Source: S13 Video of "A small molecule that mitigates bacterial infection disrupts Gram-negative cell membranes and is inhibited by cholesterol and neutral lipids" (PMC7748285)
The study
The authors work on JD1, a small lipophilic compound picked from a screen for chemicals acting on Salmonella Typhimurium inside macrophages. They test what it does to bacterial membranes and, separately, to mammalian cells.

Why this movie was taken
It is one of a dose series (0.25 to 64 µM JD1, with DMSO as the vehicle control) on RAW 264.7 mouse macrophage-like cells; no infection is described for this experiment. This file is the 16 µM dose, as printed in the frames; "D13" is probably a well label. Cells were loaded with Nile red, a lipophilic dye that stains membranes (red), and kept in medium with a low level of the dye. The grey image appears to be transmitted light. Single panel, spinning-disk type confocal scanner, 40x objective; fluorescence is a maximum projection of five images over 15 µm depth. One frame per hour, clock printed from 0 to 16 hours, 17 frames. Scale bar 20 µm according to the video legend.

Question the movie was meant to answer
Do the membranes, shape and survival of macrophages change during 16 hours in 16 µM JD1, and if so, when and how?

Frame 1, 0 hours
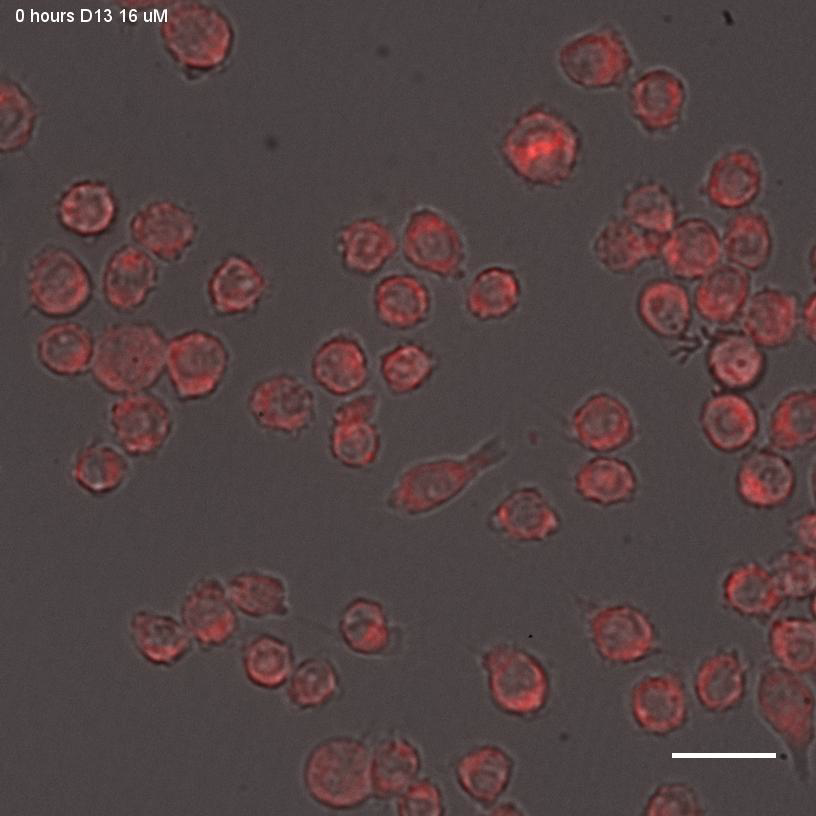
RAW 264.7 macrophages are adherent, phagocytic cells that constantly remodel their membranes: actin drives ruffles and spikes at the surface, while endocytosis and secretion exchange lipid between the plasma membrane, endosomes, Golgi and ER. Nile red partitions into all of these membranes and into lipid droplets, so it reports how much hydrophobic material there is and where it lies; it is not a direct test of viability or membrane potential. The experiment asks whether JD1, itself lipophilic and so likely to enter host membranes, disturbs them at 16 µM, through loss of integrity, blebbing, swelling, lipid build-up or detachment.

At the start the macrophages look intact. Most are rounded, about 10–12 µm across, alone or in small clusters, with short surface projections; a few are elongated, one with a drawn-out process, so these are polarised and attached. Nile red fills the cytoplasm, often as a ring around a dimmer centre that is probably the nucleus, as expected for dye in ER and other endomembranes. One larger cell holds an intense internal patch, perhaps crowded Golgi or lipid stores. I see no widespread blebbing or ghost-like cells. Rounding alone is not damage, since this line is often round when sparsely or recently plated.

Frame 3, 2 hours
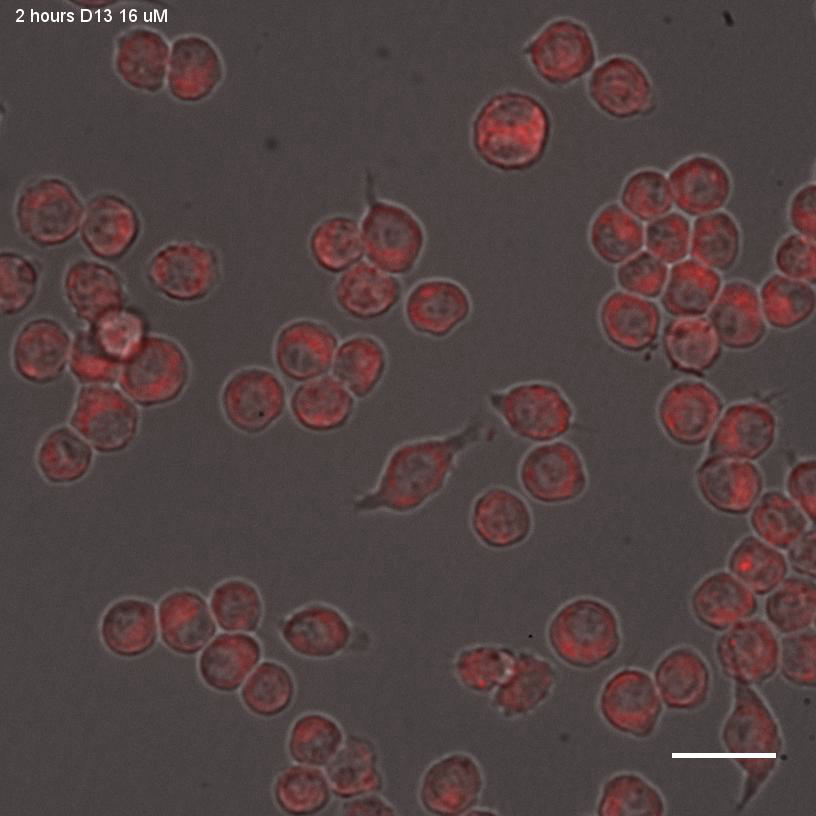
The macrophages are settling, spreading and proliferating, with no sign yet of general membrane failure. Most have lost the spiky surface seen at the start and now have smooth outlines, probably because actin ruffles and filopodia were withdrawn after handling; a focus shift may exaggerate this. Several put out tapered processes and then partly retracted them, so their cytoskeleton is still active. Neighbours have closed up into tight groups with flattened contacts.

Several cells have probably divided. In the largest group, one big cell has been replaced by two smaller ones, and a single cell near the top is now a touching pair. A large oval cell in the lower middle has become two small cells with ragged surfaces, as expected of daughters still blebbing as they separate. In the left cluster a large, pale cell without a visible nucleus, probably in mitosis, was first replaced by two small cells; the compact, refractile cell now perched over its neighbours there is perhaps one of them, still rounded.

Nile red remains cytoplasmic around dim nuclei, without a widespread rise or bright droplets. The large cell with the intense patch shows a stained band between two dim areas, so it may be binucleate, with endomembrane between its nuclei. None of this yet points to JD1.

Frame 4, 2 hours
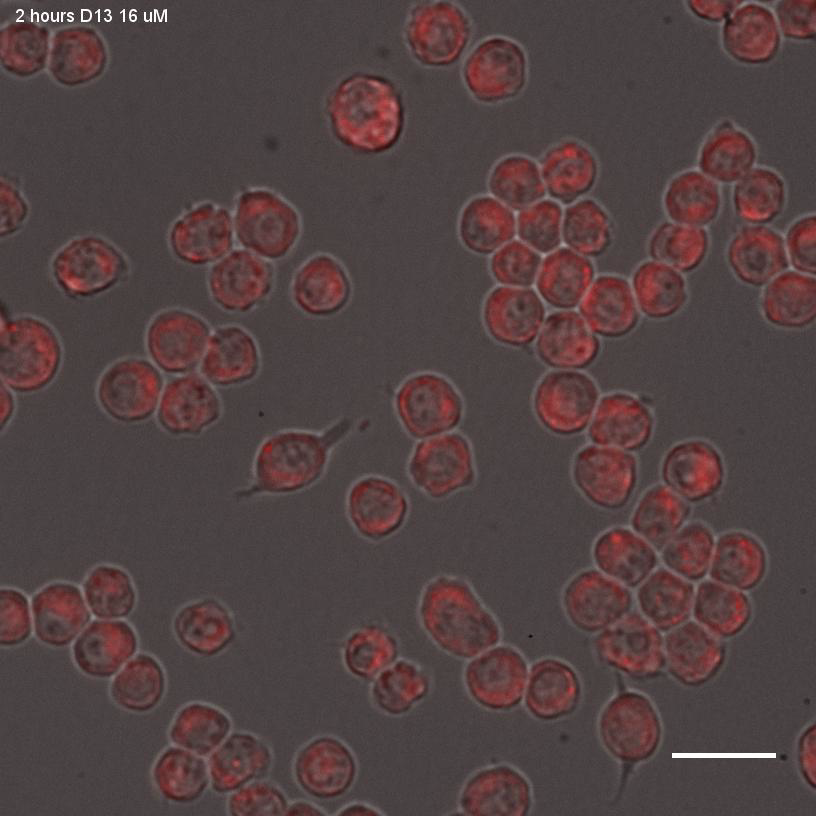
The macrophages are mostly pulling in their processes and rounding up, while staying attached to each other and still holding Nile red in the cytoplasm. The spindle-shaped cell has gathered its body into an oval with two thin stalks, the tailed cell below the lower right group has rounded its body over a thin tail, and others have lost their projections. Actomyosin contraction with weaker adhesion would produce this; it could be ordinary motility, rounding before mitosis or an early response to JD1.

The tight ten-cell group keeps its number and flattened contacts, and its ragged lower member is now smooth, so that roughness was reversible. The two ragged daughters in the lower middle have become more compact but are still uneven and in contact. The round cell beside them has stretched into a long oval, perhaps in anaphase. Several cells regain small surface bumps. Nile red looks slightly more granular in places, but without clear droplet build-up.

With one frame per hour and a clock that advances only every second frame, this is about 3 hours in. The field has shifted, taking the refractile cell out of view. The large bright cell has lost its central band, which weakens my binucleate reading, although the cell may simply have turned.

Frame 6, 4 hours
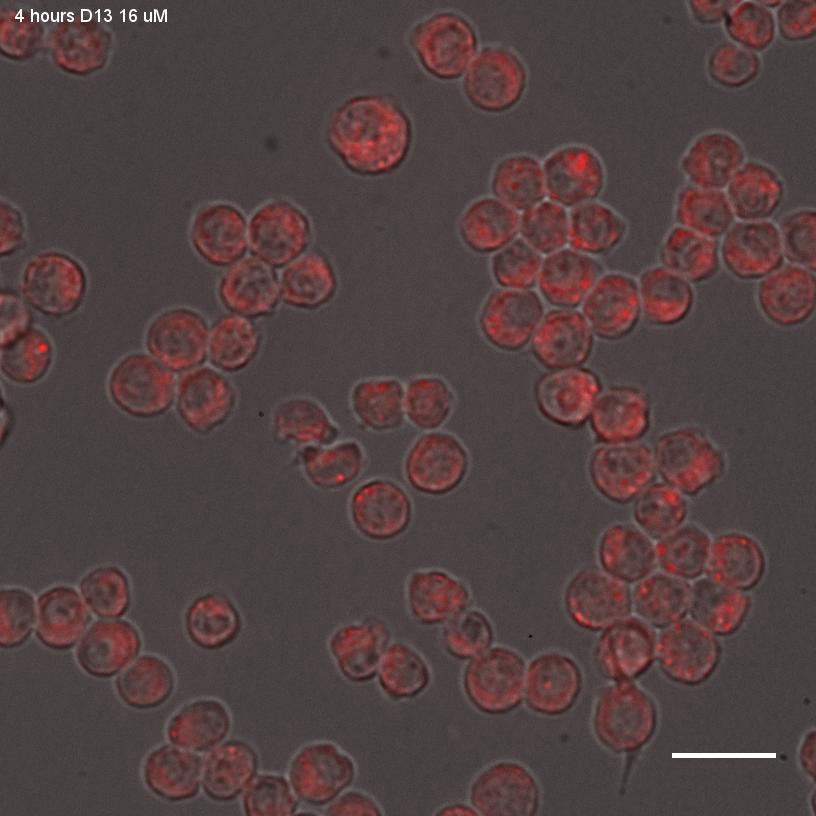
The macrophages are still dividing and regrouping, so 16 µM JD1 has not stopped proliferation by 4 hours. The former spindle-shaped cell first rounded further, then gave two cells with ragged facing edges. The upper cell of the nearby pair likewise became round before being replaced by two small, equal cells, and the elongated cell below split into two of uneven size. All three are probably divisions, so at least the spindle cell's earlier contraction is better read as mitotic rounding than as a JD1 response.

Separate cells have crawled into contact and joined groups, which needs working actin and adhesion. The two small daughters in the lower middle stay in contact, with smoother outlines.

Nile red is becoming more punctate in several cells: discrete bright spots in the same field have risen from about 70 to about 100 in two hours, and one cell at the edge of the ten-cell group has built up a bright patch from a small spot. This may be lipid droplets or crowded endolysosomal membrane; focus could contribute. I see no ghosts or widespread blebbing.

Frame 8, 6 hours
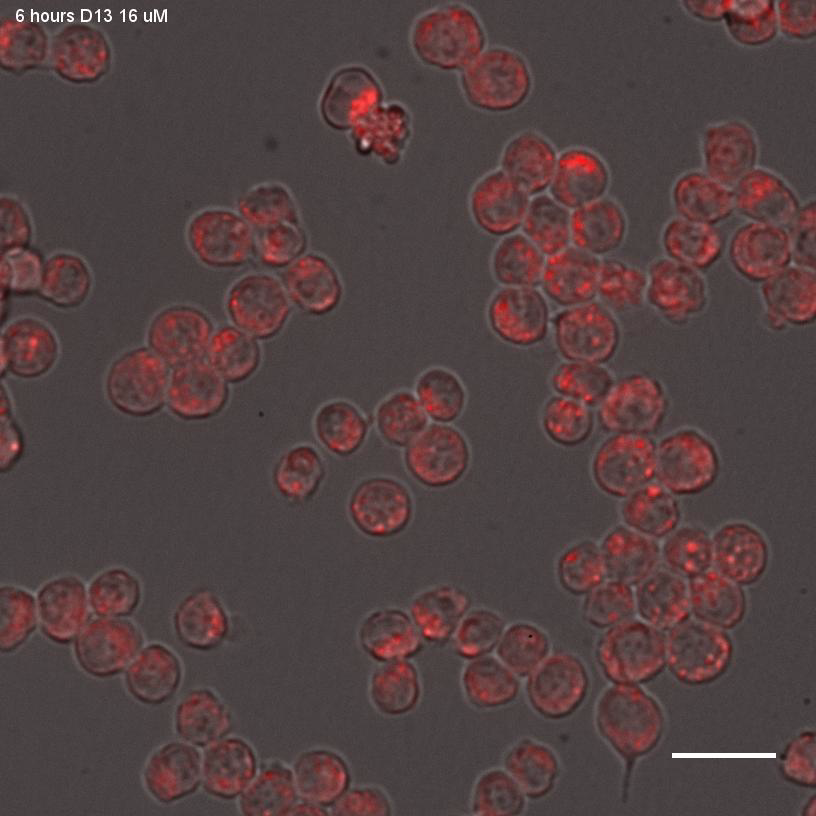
One macrophage is now dying while most others survive and keep dividing. The large cell with the intense Nile red patch first became ragged and blebbed, then resolved into a clear, swollen dome with a stained cap and a cluster of small beads. Blebbing that fragments into beads looks like apoptosis, and the clear swelling suggests its membrane is failing too, as in secondary necrosis. It was unusually large, so a failed division could be the cause rather than JD1.

Elsewhere, the cell just below the ten-cell group and one in the upper left group each gave two smaller cells, probably daughters, and the former spindle cell's two daughters have separated and smoothed. One member of the ten-cell group has instead shrunk and become ragged, perhaps in early blebbing or withdrawal.

Nile red is now clearly more punctate across many intact cells, with distinct bright spots in the lower right group. This strengthens the case for lipid droplets or lipid-loaded endolysosomes, though the dye alone cannot separate them.

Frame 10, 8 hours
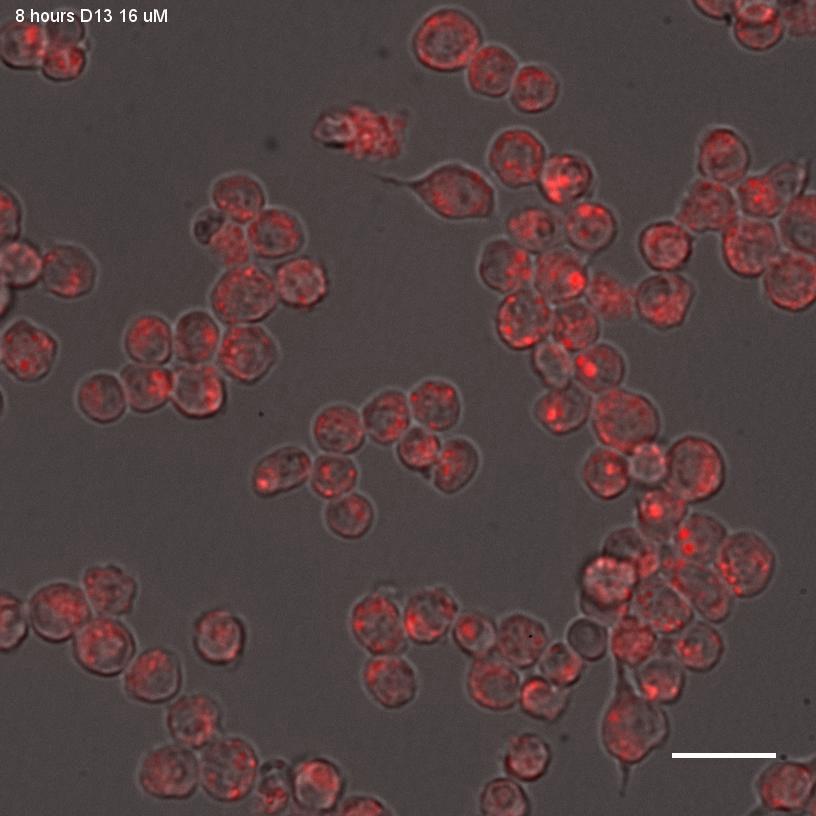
Proliferation probably still outpaces death at 8 hours, while a minority of macrophages fail. The lower cell of the top pair has been replaced by two, the four-cell cluster left of centre now has six, and a large central cell first constricted, then gave two small cells, so 16 µM JD1 has not blocked mitosis. Motility also persists: one member of the ten-cell group has left it and polarised, with a long process.

The first casualty's clear dome has collapsed into a ragged, stained mass, supporting secondary necrosis, and others now follow a similar path. In the lower right group a large, smooth cell blebbed violently, then resolved into a stained, shapeless body beside a clear, almost unstained bubble. In the upper left cluster another cell swelled clear and fragmented, leaving a dark body and stained debris beside its living neighbours. A top left cell has a clear bubble, and a small cell near the bottom edge has fragmented. The ragged member of the ten-cell group has lost its outline without beading, so it may be a remnant.

In many survivors, especially in the ten-cell group and below it, Nile red now gathers into one or two large, bright foci, probably enlarging droplets or clustered endolysosomes. These cells keep intact outlines, so the build-up is not itself lethal so far.

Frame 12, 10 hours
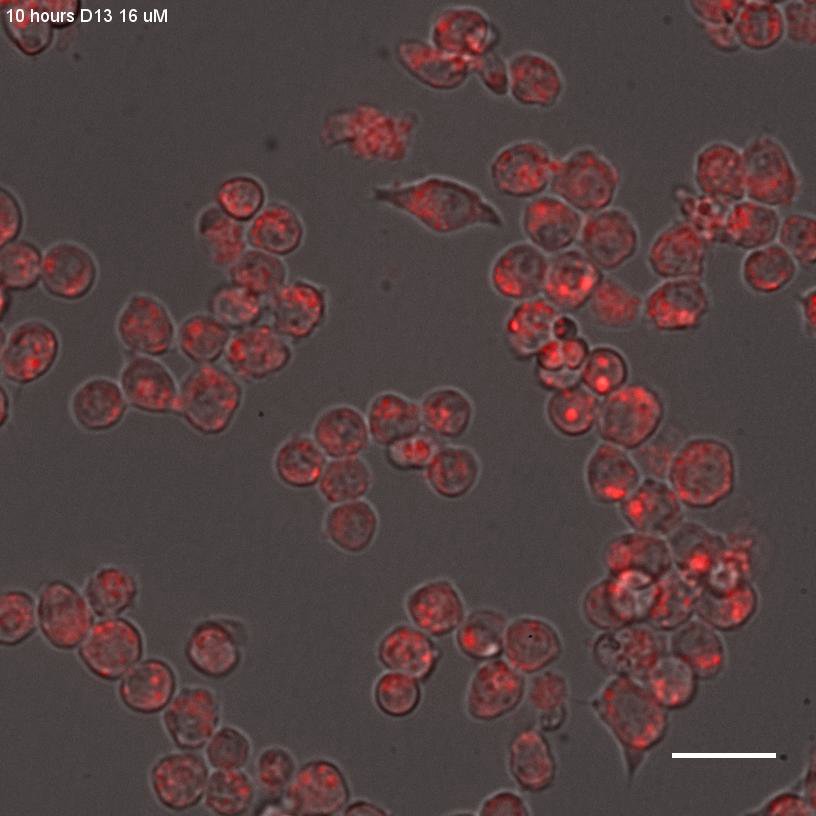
More macrophages are now dying, by apoptosis-like fragmentation or by swelling, while others keep dividing. One member of the ten-cell group shrank and pinched, and a cluster of separate, smooth, stained spheres now lies there, perhaps including its pale neighbour. In the upper right group a dark, compact cell has been replaced by a ring of beads. Spheres and beads suggest actomyosin-driven blebbing followed by break-up into apoptotic bodies. In the lower middle group, two cells condensed, leaving a faint, ragged remnant.

At the outer side of the lower right group, a smooth cell full of Nile red spots has burst within this last hour into stained debris beside a faint, dye-poor balloon, so its membrane has probably failed by swelling. A small refractile body higher in the group has dwindled to a hazy remnant. The larger refractile cell there keeps its stain and lies over its neighbours, so it need not be dying.

Meanwhile three large cells, in the top, upper left and bottom left groups, have each given two, two of them through a visible dumbbell stage. The polarised cell now has processes at both ends.

Nile red foci remain large in some survivors, but have dispersed in the upper ten-cell group as those cells broadened, and large foci are no longer becoming more numerous overall, so my enlargement reading was too simple.

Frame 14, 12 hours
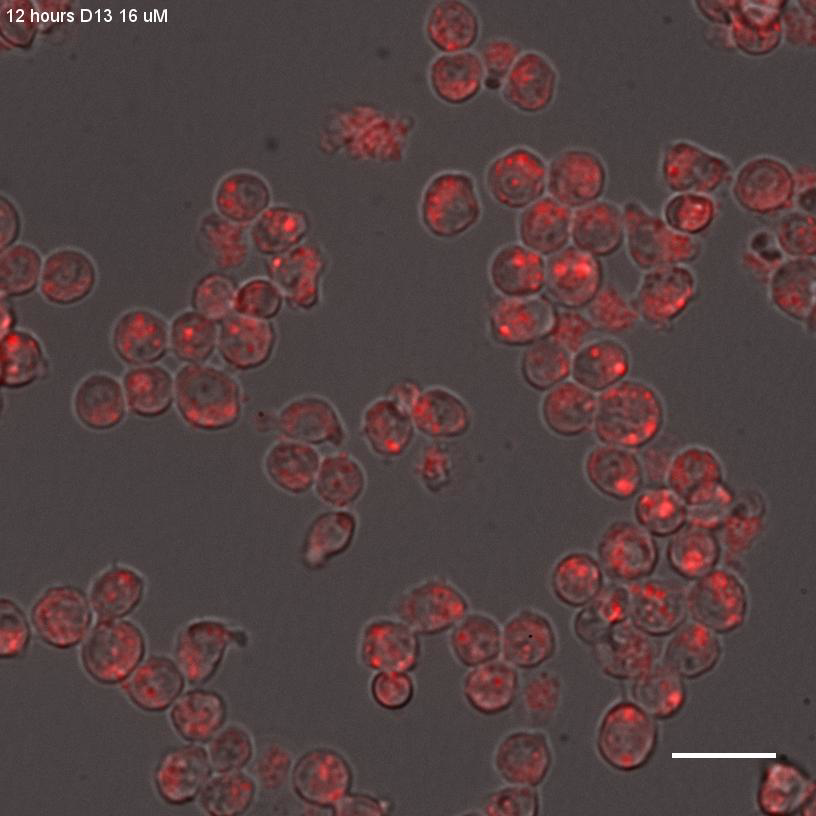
Macrophage death is now spreading by small steps, often ending in an anchored remnant rather than clean removal. The spheres in the ten-cell group have collapsed into a ragged, stained patch without an outline. The condensed cell in the middle group first shed dark beads, then left similar debris. Near the upper right edge, an apparently intact cell shrank and fragmented within this interval, while small cells in the top and bottom left groups have also become remnants. Apoptosis followed by membrane breakdown fits these sequences. The ring of beads in the upper right group is an exception: it has gone, and a compact, brightly stained cell with a dark cap occupies its place. Either the beads were cleared, perhaps by a neighbour, or that cell drew its blebs back in.

The pale neighbour beneath the spheres is a rounded, intact cell, so I was wrong to suggest it might belong to them. One compact, refractile cell in the upper left group broadened again, so condensation alone does not mean death.

Survivors remain active: a large cell on the right was replaced by two, probably daughters, and the polarised cell withdrew its processes and rounded, perhaps before mitosis. Nile red foci persist in some cells but have dispersed in others, consistent with changing lipid stores or endolysosomes.

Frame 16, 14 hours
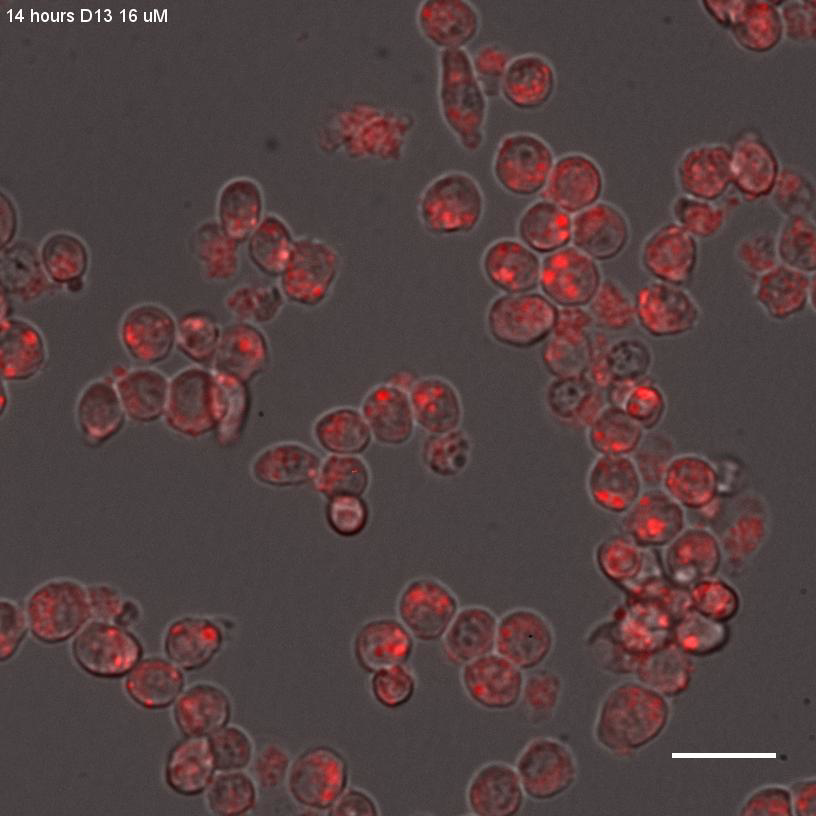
Macrophage death is speeding up locally, and some cells now end as nearly dye-poor, granular bodies. Just below the ten-cell group, a large cell was first replaced by two, probably daughters. By this frame, two cells there that had been stained, one of them apparently a new daughter, have given way to dim spheres with dark granules, with stained debris alongside. Abrupt loss of cytoplasmic Nile red suggests membrane failure and leakage, though apoptosis could have come first. A similar pale body lies at the left edge.

The bottom left group shows a more apoptosis-like route: an intact cell fragmented into beads, then collapsed into stained debris. The middle group's ragged remnant has rounded into a granular body, so such remnants are not always fixed, as I implied.

Survivors still change shape. One top-group cell elongated into a spindle, and refractile members of the ten-cell group broadened again. The cell that had left the ten-cell group and polarised stays round and smooth, with bright foci; it has not divided. The lowest cell of the middle group, which had put out a blunt process, is now compact and refractile: mitosis or early death. Survivors keep their Nile red foci.

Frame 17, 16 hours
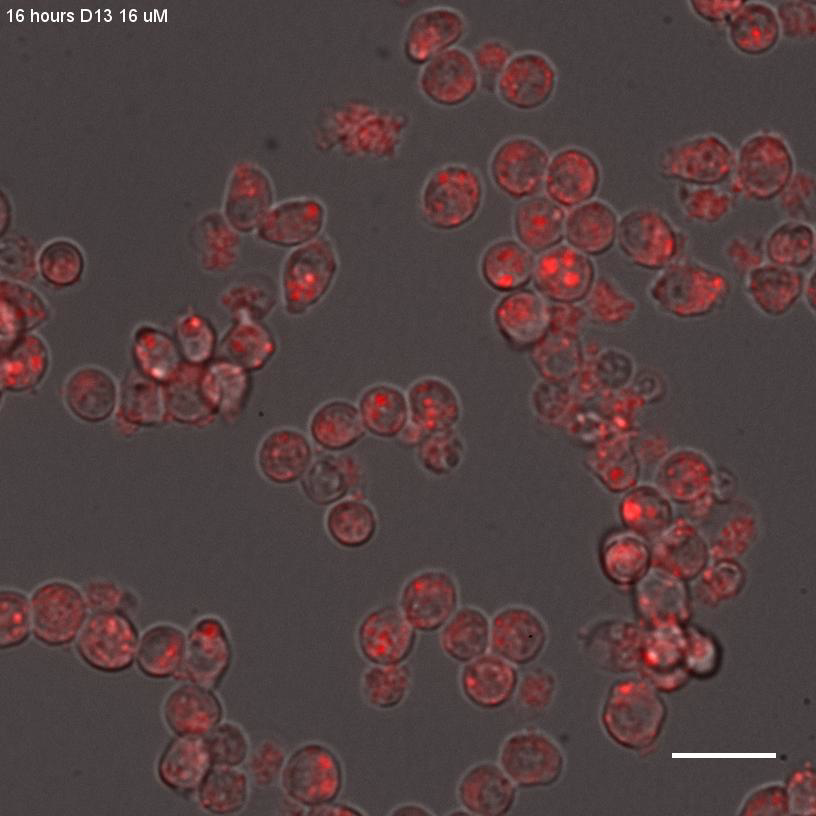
Macrophage death continues to the end at 16 hours, mostly beside earlier casualties, and I see no clear new division this interval. Below the ten-cell group, a compact, brightly stained cell has been replaced by beads and debris, fitting apoptotic break-up, and the smooth cell beneath it has become ragged and angular. In the middle group, an intact cell has turned pale with stained debris beside it, so its membrane has probably failed. The upper left cluster has contracted: some members are now angular and refractile, while others have lost their clear outlines.

Condensation leads two ways: the small compact cell in the lower middle group became a remnant, whereas the refractile one beneath the middle group broadened again.

Most macrophages still look intact. The spindle-shaped cell rounded, a cell on the right polarised, and one ten-cell-group member keeps several large Nile red foci. Loss is therefore gradual and uneven, not a synchronous membrane collapse. In single fields of the same series, cells at 0.25 and 0.5 µM keep diffuse stain and go on filling the field, whereas at 32 and 64 µM nearly all are shrunken or ghost-like by 4 hours. That places 16 µM near a threshold and makes JD1 the likely main cause, although no vehicle field was available for comparison.

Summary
RAW 264.7 macrophages attach, spread and divide by remodelling actin and membranes; Nile red reports where hydrophobic material lies in those membranes and in lipid stores. In 16 µM JD1 most cells start intact, and by 2 hours they have smoothed and packed into groups. From the first two hours to about 14 hours some probably divide, and cells move between groups and extend or withdraw processes.

Nile red changes from diffuse and perinuclear to punctate by 4–6 hours, with large foci in many intact cells by 8 hours. Bright spots in the field rise from about 70 at 3 hours to a peak near 175 at 9–10 hours, then fall to about 120 at 16 hours, while large foci persist in some cells. The first clear death, of one unusually large cell, comes at about 6 hours. From 8 hours scattered cells bleb, bead or swell, mostly collapsing into stained debris, probably by apoptosis followed by membrane breakdown or by swelling and rupture. After 12 hours losses concentrate below the ten-cell group, where some cells become dye-poor bodies. At 16 hours roughly a quarter of the bodies in view look like remnants; most cells still look intact.

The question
Yes: membrane staining, shape and survival all change. Puncta appear by 4–6 hours and large foci by 8. Early rounding is reversible and partly mitotic, and early ragged pairs are probably daughters; blebbing and fragmentation begin at about 6 hours and accumulate to 16 hours. Death affects a growing minority, one cell at a time, so there is no abrupt, general membrane failure. Expansion also stalls: between 3 and 16 hours the stained area grows only about 8%, including remnants.

The rest of the dose series makes JD1 the likely cause. In the 0.25 and 0.5 µM fields, imaged in the same way, large foci stay few, and stained area grows about 66% and 58% over the same hours, so dye and repeated illumination alone do not explain the result. At 8 µM foci appear later and are still numerous at 16 hours while cells keep spreading over the field (about 60% more area). At 32 and 64 µM nearly all cells are shrunken or ghost-like by 4 hours. Refractile cells lying over neighbours also occur at 0.25 µM, so that appearance alone is not toxicity. One field per dose was compared, without a matching vehicle movie. Nile red does not measure viability, and hourly frames, a clock that advances every second frame and an early field shift limit timing and tracking.

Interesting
1. Nile red foci depend on dose and diverge between cells: one ten-cell-group member holds several large foci from 12 to 16 hours, while neighbours stay diffuse. The change is clear, though its identity is not. Nile red binds both neutral and polar lipids and has been used to detect drug-induced lysosomal phospholipid storage as well as droplets (PMC7664898). Test with a neutral-lipid and a phospholipidosis dye side by side, perilipin-2 and LAMP1 staining, and a DGAT inhibitor, with vehicle controls.

2. Most corpses persist although their neighbours are phagocytes. The first casualty's debris remains from 8 to 16 hours, and other remnants lie against living cells; one ring of beads disappeared within an hour, so some clearance is possible. Impaired efferocytosis is a guess, since this line may clear corpses slowly anyway. Test by feeding pHrodo-labelled apoptotic cells with and without JD1, and label phosphatidylserine with annexin V.

3. Late deaths cluster beside earlier ones, especially below the ten-cell group. I am moderately sure of the pattern; crowding alone could produce it, or dying cells could release harmful signals. Unscavenged apoptotic cells are known to progress to a lytic phase, which caspase-3 can drive by cleaving DFNA5 (PMC5216131). Test by spatial statistics across wells, varied density, and time-lapse with caspase-3/7 and membrane-impermeant DNA dyes.

